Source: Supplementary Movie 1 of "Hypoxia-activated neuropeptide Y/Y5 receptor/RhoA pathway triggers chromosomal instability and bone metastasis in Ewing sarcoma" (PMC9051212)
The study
The authors examine how low oxygen and the neuropeptide Y (NPY) system affect Ewing sarcoma cells and their spread. As a simpler test system they use CHO-K1 cells (Chinese hamster ovary line), which express negligible NPY and NPY receptors of their own, and transfect them with single human NPY receptors fused to EGFP.

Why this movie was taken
It belongs to a set of time-lapse recordings following cells soon after transient transfection with EGFP alone or with Y1R-, Y2R- or Y5R-EGFP. Here the cells carry Y1R-EGFP. Fields with EGFP-positive cells were chosen 4 h after transfection and imaged on a Nikon TE300 microscope for up to 96 h, in bright field and fluorescence. The frames shown are a single greyscale panel, apparently the EGFP fluorescence channel (bright = Y1R-EGFP); this is inferred, not labelled. There are 6 frames; the interval between them, the clock time and the scale are not given.

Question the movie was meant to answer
How do CHO-K1 cells expressing Y1R-EGFP behave over time, in particular if they enter division?

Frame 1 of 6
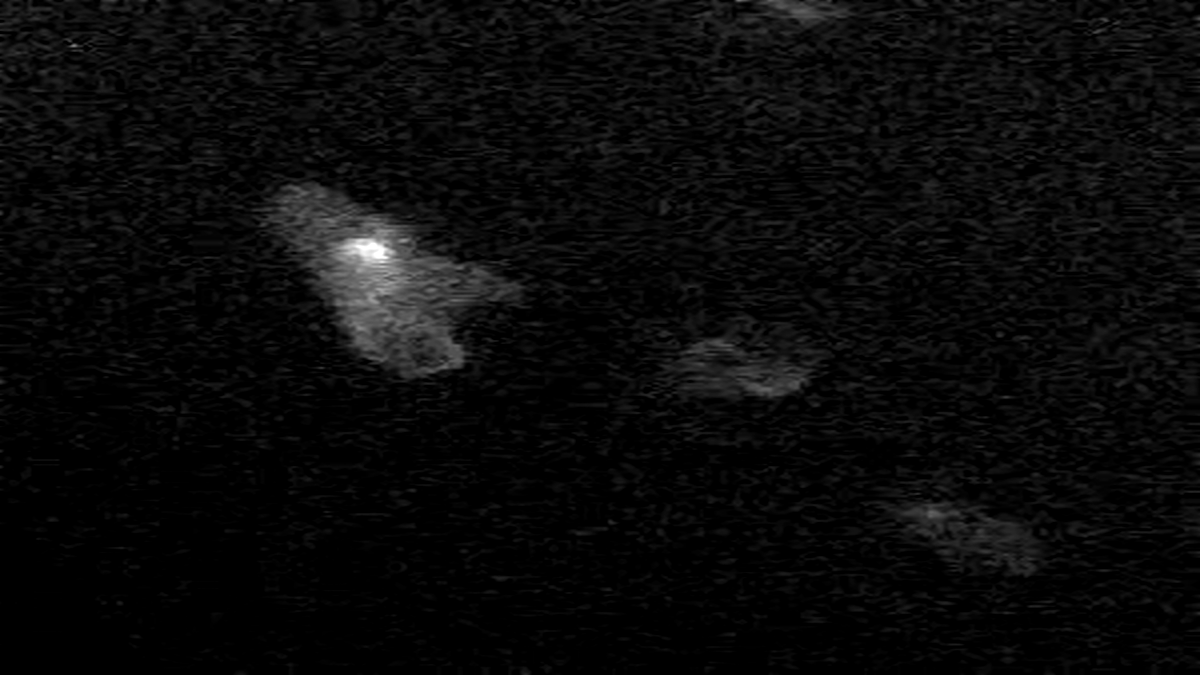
These CHO-K1 cells are making a receptor they normally lack: human Y1R, a seven-pass membrane receptor that couples to Gi and, when NPY binds, lowers cAMP and can feed into growth signalling. The EGFP tag travels with it from synthesis in the endoplasmic reticulum, through the Golgi, to the plasma membrane, and back through endosomes if it is internalised. Because CHO-K1 cells have almost no NPY or NPY receptors of their own, any change in behaviour can be compared with cells carrying EGFP alone or another receptor. The test is division: an adherent cell should round up, separate its chromosomes, then pinch in two and respread.

The brightest cell is in interphase, judging by its flat, spread body and broad protrusions, with no rounding or cleavage furrow. Y1R-EGFP is diffuse through it and concentrated in one compact central spot, probably the Golgi or a recycling compartment beside the nucleus, though a clump of overexpressed protein would look similar. The lobed outline could also be two touching cells; the nucleus cannot be identified with confidence. Its neighbours are much dimmer, as expected when transient transfection delivers unequal plasmid doses, and they too look elongated and attached rather than mitotic.

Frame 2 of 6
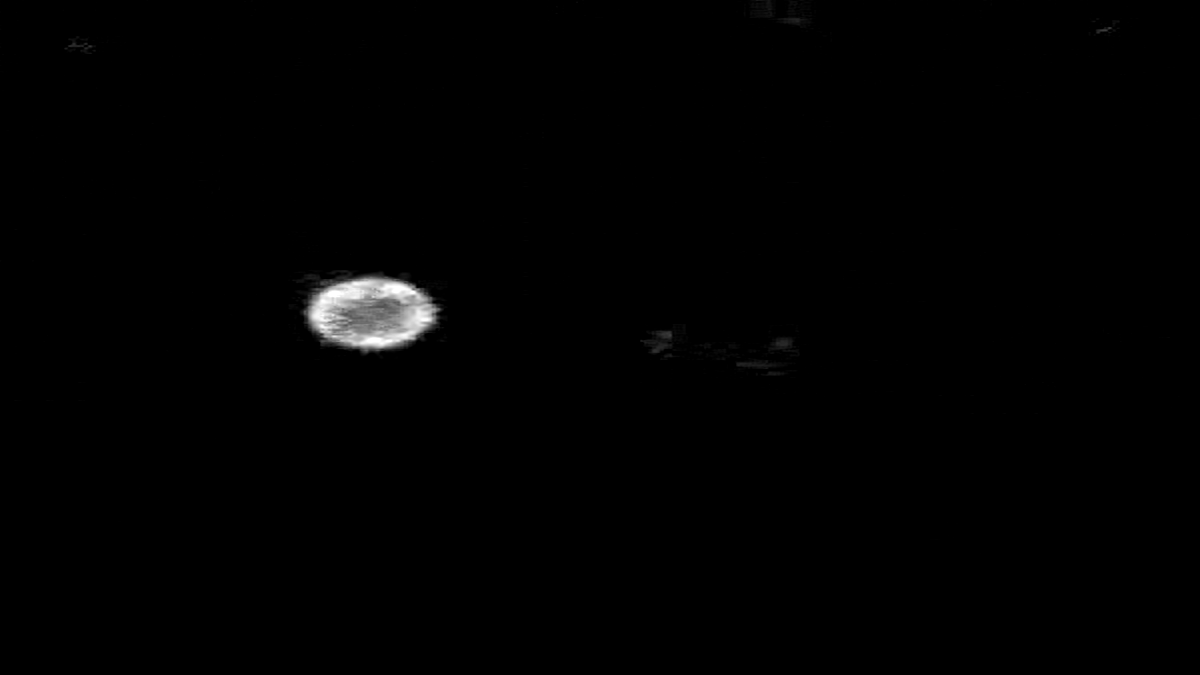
The bright cell has withdrawn its protrusions and rounded into a smooth, compact body, as expected if it has entered mitosis. In dividing adherent cells generally, CDK1 activity loosens focal adhesions while RhoA-driven actomyosin tension and rising internal pressure round the cell, making room for a spindle. The single body makes one lobed cell the likelier reading of the earlier outline.

Y1R-EGFP now forms a bright rim around a dimmer centre, and the compact spot is gone. The rim fits receptor in the plasma membrane and peripheral endomembranes, with the chromosome and spindle region probably excluding it; the lost spot would fit Golgi breakup at mitotic entry. Rounding also stacks more receptor in the light path, so brightness alone does not show new synthesis. No furrow is visible, so division has not been shown, and detachment or early death remains possible, although no blebs or fragments are obvious. The neighbours' fading accompanies a darker background and may reflect display scaling.

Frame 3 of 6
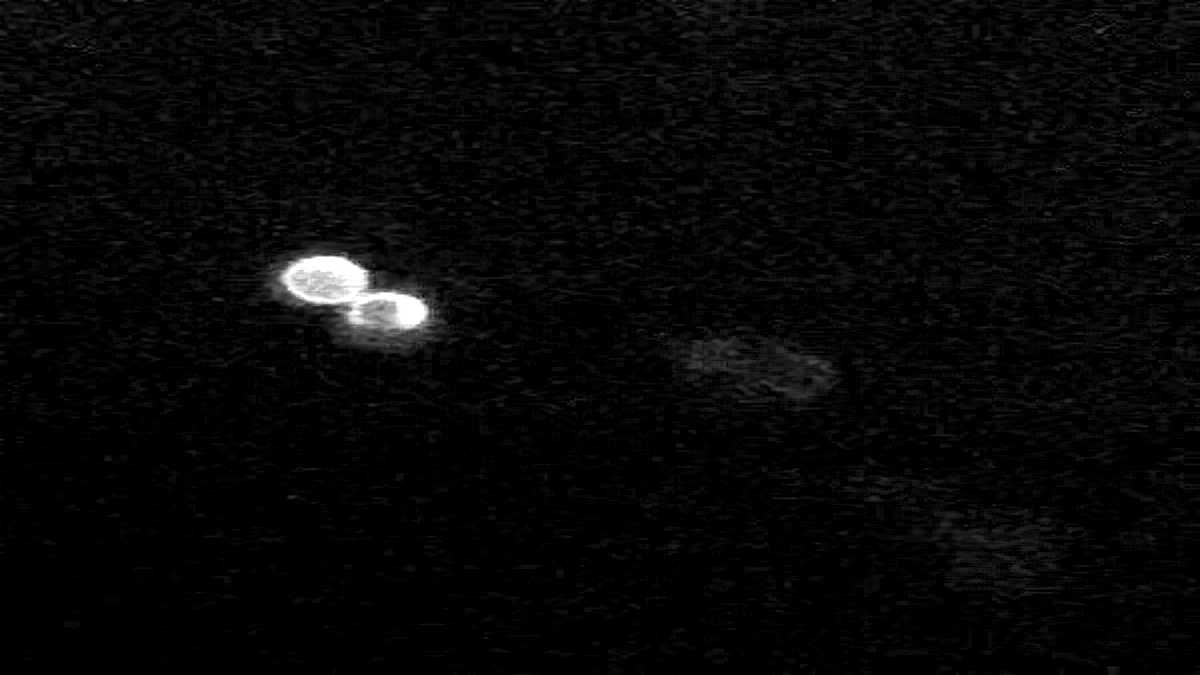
The bright cell has pinched into two, so its earlier rounding was mitotic rather than detachment or death. Two compact daughters, each smaller than the mother, now meet at a narrow contact, which fits late cytokinesis or shortly afterward. In animal cells generally, the anaphase spindle activates RhoA at the equator, an actomyosin ring pinches the cell in two, and ESCRT proteins later cut the remaining bridge. The furrowing itself fell between frames, and whether the daughters still share cytoplasm cannot be resolved. The separation could still reverse: in the paper's Y5R recording of cytokinesis failure, two round bodies are followed by a single round one.

Both daughters inherited Y1R-EGFP, as expected when membrane and endomembranes are partitioned. One has a dimmer area beside a bright cap, probably a re-forming nucleus next to reassembling Golgi or clustered endosomes. The same daughter has a faint skirt that reaches well beyond any halo around its equally bright sister, so it is probably early respreading rather than stray light, and this daughter is probably flattening first. The dim neighbours are visible again and still attached, so their earlier fading was probably display scaling. One division shows that Y1R expression permits mitosis, not that it promotes it.

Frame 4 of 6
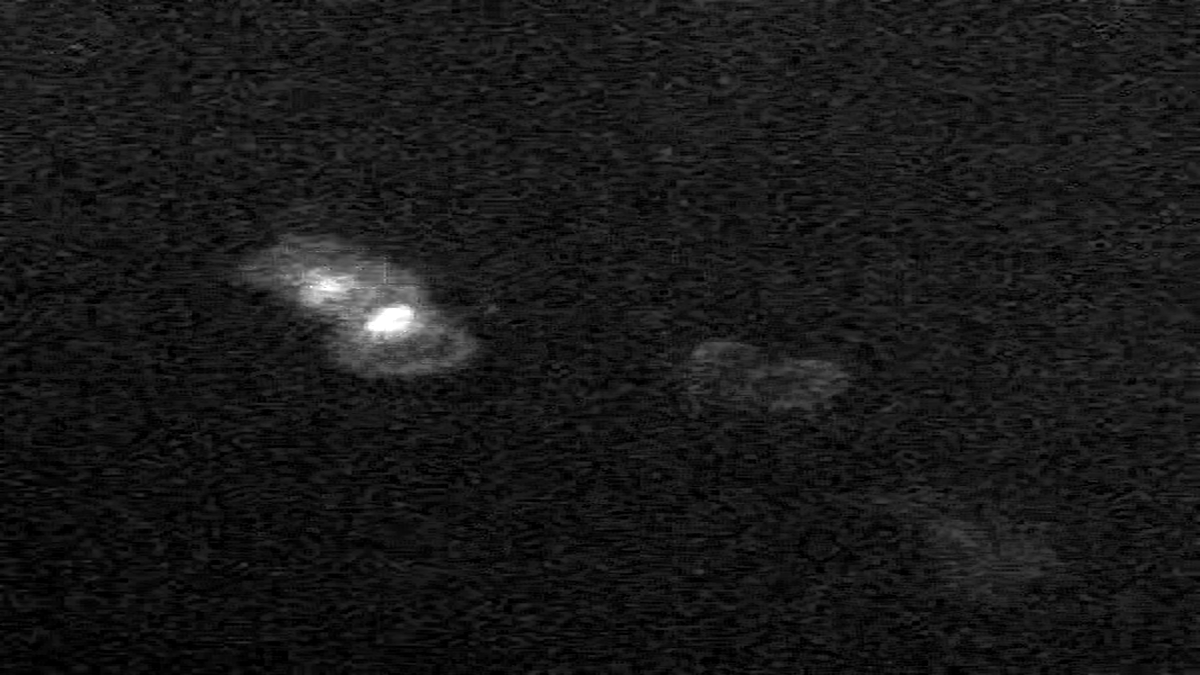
Both daughters have left the rounded state and are respreading toward an interphase shape. Each compact body has become a broader, flatter cell still touching its sister, although together they cover only about four-fifths of the mother's original footprint, so spreading is probably not finished. In adherent cells generally, falling CDK1 activity lets cortical tension relax and integrin adhesions rebuild, while Rac-driven actin pushes the edge outward. The lower daughter's body now fills the region of its earlier skirt, which supports early respreading there. Thinning also places less receptor in the light path, so the dimmer bodies need not mean Y1R-EGFP loss.

Y1R-EGFP is again concentrated in one compact spot per daughter, near mid-cell in the upper one and against the sister-facing side in the lower one. This favours a Golgi or recycling compartment that dispersed at mitosis and reassembled in both cells; an inert clump would less readily reappear in each, although the bright rounded stage could have masked one. The brighter spot in the lower daughter may reflect unequal inheritance, tighter packing or focus. The dim neighbours remain attached; the nearest has two lobes, much as it did before, so this is not evidence that it divided.

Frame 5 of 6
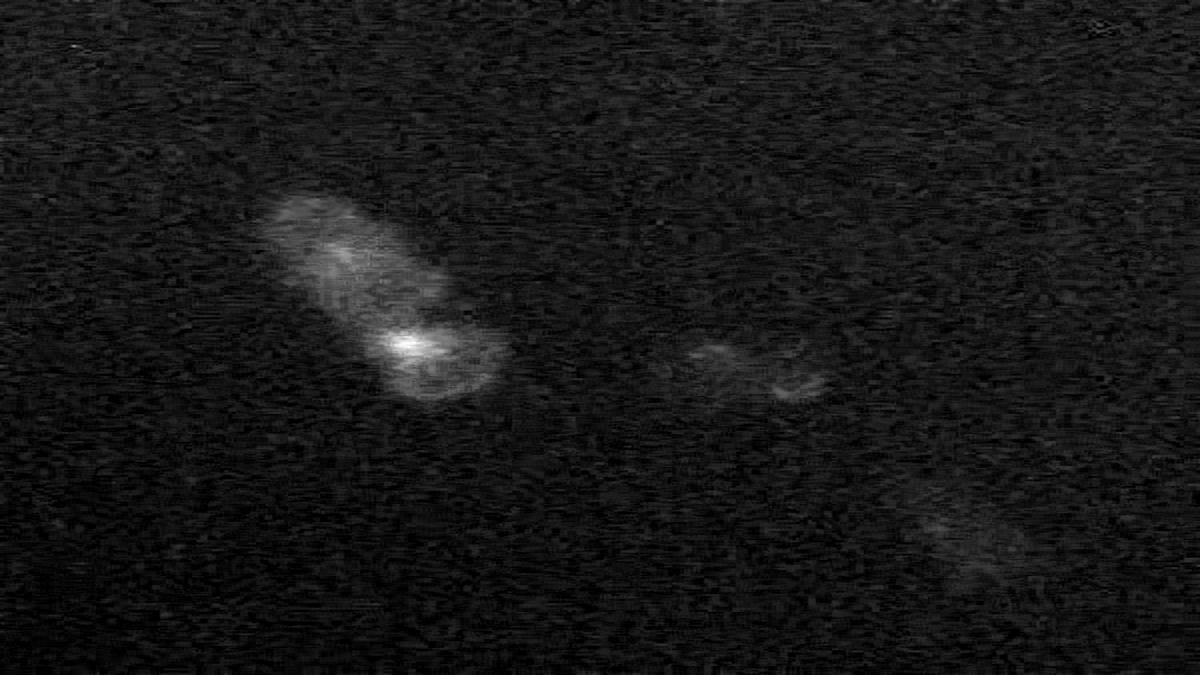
Both daughters go on spreading, and neither rounds up or furrows for a second division. The upper daughter has grown most: its outer part has extended away from its sister into a longer, blunt-ended body, and its area has risen by nearly half. The lower daughter has enlarged by about a fifth. Together they now cover slightly more than the mother did, and their two Y1R-EGFP spots are about twice as far apart as before. Continued actin protrusion and new adhesion would explain this late phase of respreading, with the sisters perhaps beginning to crawl apart while still in contact.

The upper daughter's compact Y1R-EGFP spot has lost about half its contrast with the surrounding cytoplasm, while the lower daughter's still stands out sharply. Because only one sister changed, bleaching or a focus shift of the whole field is an unlikely explanation. The upper cell's Golgi or recycling compartment has probably loosened, sent receptor onward to the surface, or moved out of focus as that cell changed shape. The wider, dimmer cytoplasm in both fits thinning as they flatten, though turnover or falling synthesis might add to it. The nearest neighbour shows two faint arcs without rounding, as it had two parts at the start, so no division is indicated.

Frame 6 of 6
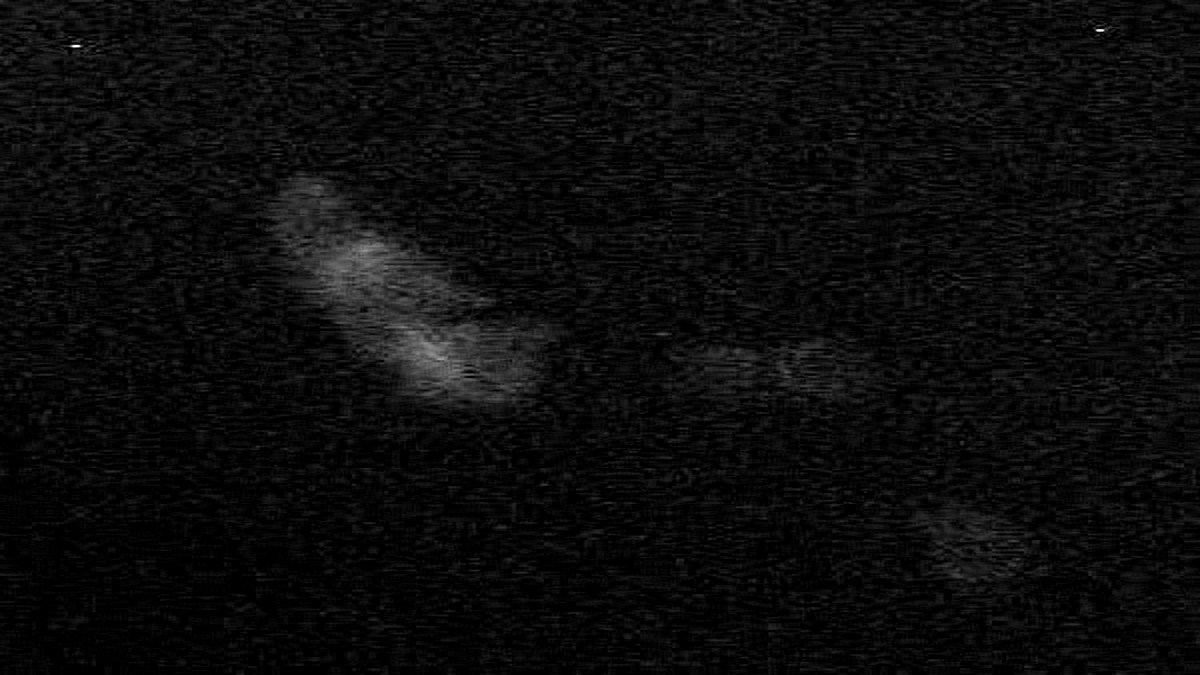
Both daughters finish the movie alive-looking, attached and still in contact, with neither rounding nor furrowing for a second division. Their combined area has grown only slightly, so respreading has nearly levelled off. The upper daughter has drawn out further, with a narrower outer end, and the lower one has shifted sideways, opening a notch between them on one side. They are probably remodelling actin and adhesions as interphase cells. Their border is hard to trace elsewhere, but two separate centres of Y1R-EGFP remain with dimmer cytoplasm between them, unlike the single round body that follows in the paper's Y5R recording of cytokinesis failure.

The lower daughter's compact Y1R-EGFP spot has loosened into a broad, weak patch with about half its earlier contrast, much like its sister's. Dimmer display could not by itself remove that contrast with the cytoplasm, so receptor has probably dispersed from the Golgi or recycling compartment, perhaps as synthesis from the transient plasmid declines, though defocus could do the same. The sisters now look more alike, which makes the earlier difference likelier to be packing or focus than lasting unequal inheritance.

The nearest neighbour appears as two faint adjoining areas, possibly two cells, but it had two parts from the start and no division was seen there. The sequence shows one Y1R-expressing cell completing an apparently normal two-way division; any effect of Y1R on division needs the control cells.

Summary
CHO-K1 cells carry human Y1R-EGFP through the endoplasmic reticulum, Golgi, plasma membrane and endosomes, so the tag reports both cell shape and receptor location. No clock or interval is given, so times are frame numbers only. In frame 1 the brightest cell was spread and in interphase, with receptor concentrated in one compact spot, probably Golgi or a recycling compartment. By frame 2 it had rounded up, no spot was visible, and receptor formed a bright rim around a dimmer centre. By frame 3 two compact daughters had replaced it, which identifies the rounding as mitotic, and one was probably already respreading. Cortical actomyosin tension generally drives such rounding, and an equatorial actomyosin ring splits the cell, though the furrowing fell between frames. By frame 4 both daughters were flattening and each held a compact spot. By frame 5 they had spread to about the mother's footprint and their spots were twice as far apart; frame 6 added little area. They stayed in contact while the spots faded, first in the upper daughter and then in the lower. The dim neighbours showed no clear division; the nearest looked two-part from the start.

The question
The movie answers this partly. A Y1R-EGFP-expressing CHO-K1 cell can enter mitosis and complete an apparently normal two-way division: frame 1 shows interphase, frame 2 rounding, frame 3 two daughters and frames 4 and 5 their respreading. Two bodies in one frame would not be enough, because in the paper's Y5R recording of cytokinesis failure two round bodies are followed by one. Here the pair stays two-bodied, each with its own receptor centre, through frame 6, without a second rounding or any sign of death. Complete abscission, chromosome segregation and the nuclear number of each daughter cannot be seen. The duration of mitosis and the cycle length are also unknown. With one dividing cell, the movie cannot say how often Y1R cells divide or whether Y1R alters division; that needs counts against EGFP, Y2R and Y5R cells.

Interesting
First, the receptor's compact spot was not visible in the rounded cell and a spot appeared in both daughters (frames 1, 2 and 4). In mammalian cells the Golgi disperses by metaphase and reassembles in each daughter, whereas Rab11 recycling endosomes cluster at the spindle poles (PMC6664238), so Golgi is the likelier reading. I am moderately confident, since bright rounding could hide a spot; imaging with Golgi and Rab11 markers would separate them.

Second, Y1R-EGFP was peripheral during rounding (frame 2). Clathrin-mediated endocytosis shuts down in early mitosis (PMC3924242), so receptor may be held at the surface, where NPY could reach it, but thick-cell optics and peripheral endomembranes could also make a rim. Confidence is low to moderate. Confocal imaging with surface-tagged Y1R, plus a cAMP sensor and added NPY, would test location and signalling.

Third, the sisters' spots differed in frame 4 and faded at different times, ending alike in frame 6. The upper spot lost about half its contrast while its sister's stayed sharp (frame 5), which argues against bleaching or whole-field defocus for that step. Their trafficking may be out of step, or synthesis from the plasmid may be declining. Confidence is low because focus within each cell could contribute. Z-stacks with a co-expressed soluble reference protein, and pulse-chase labelling of SNAP-tagged Y1R, would help.

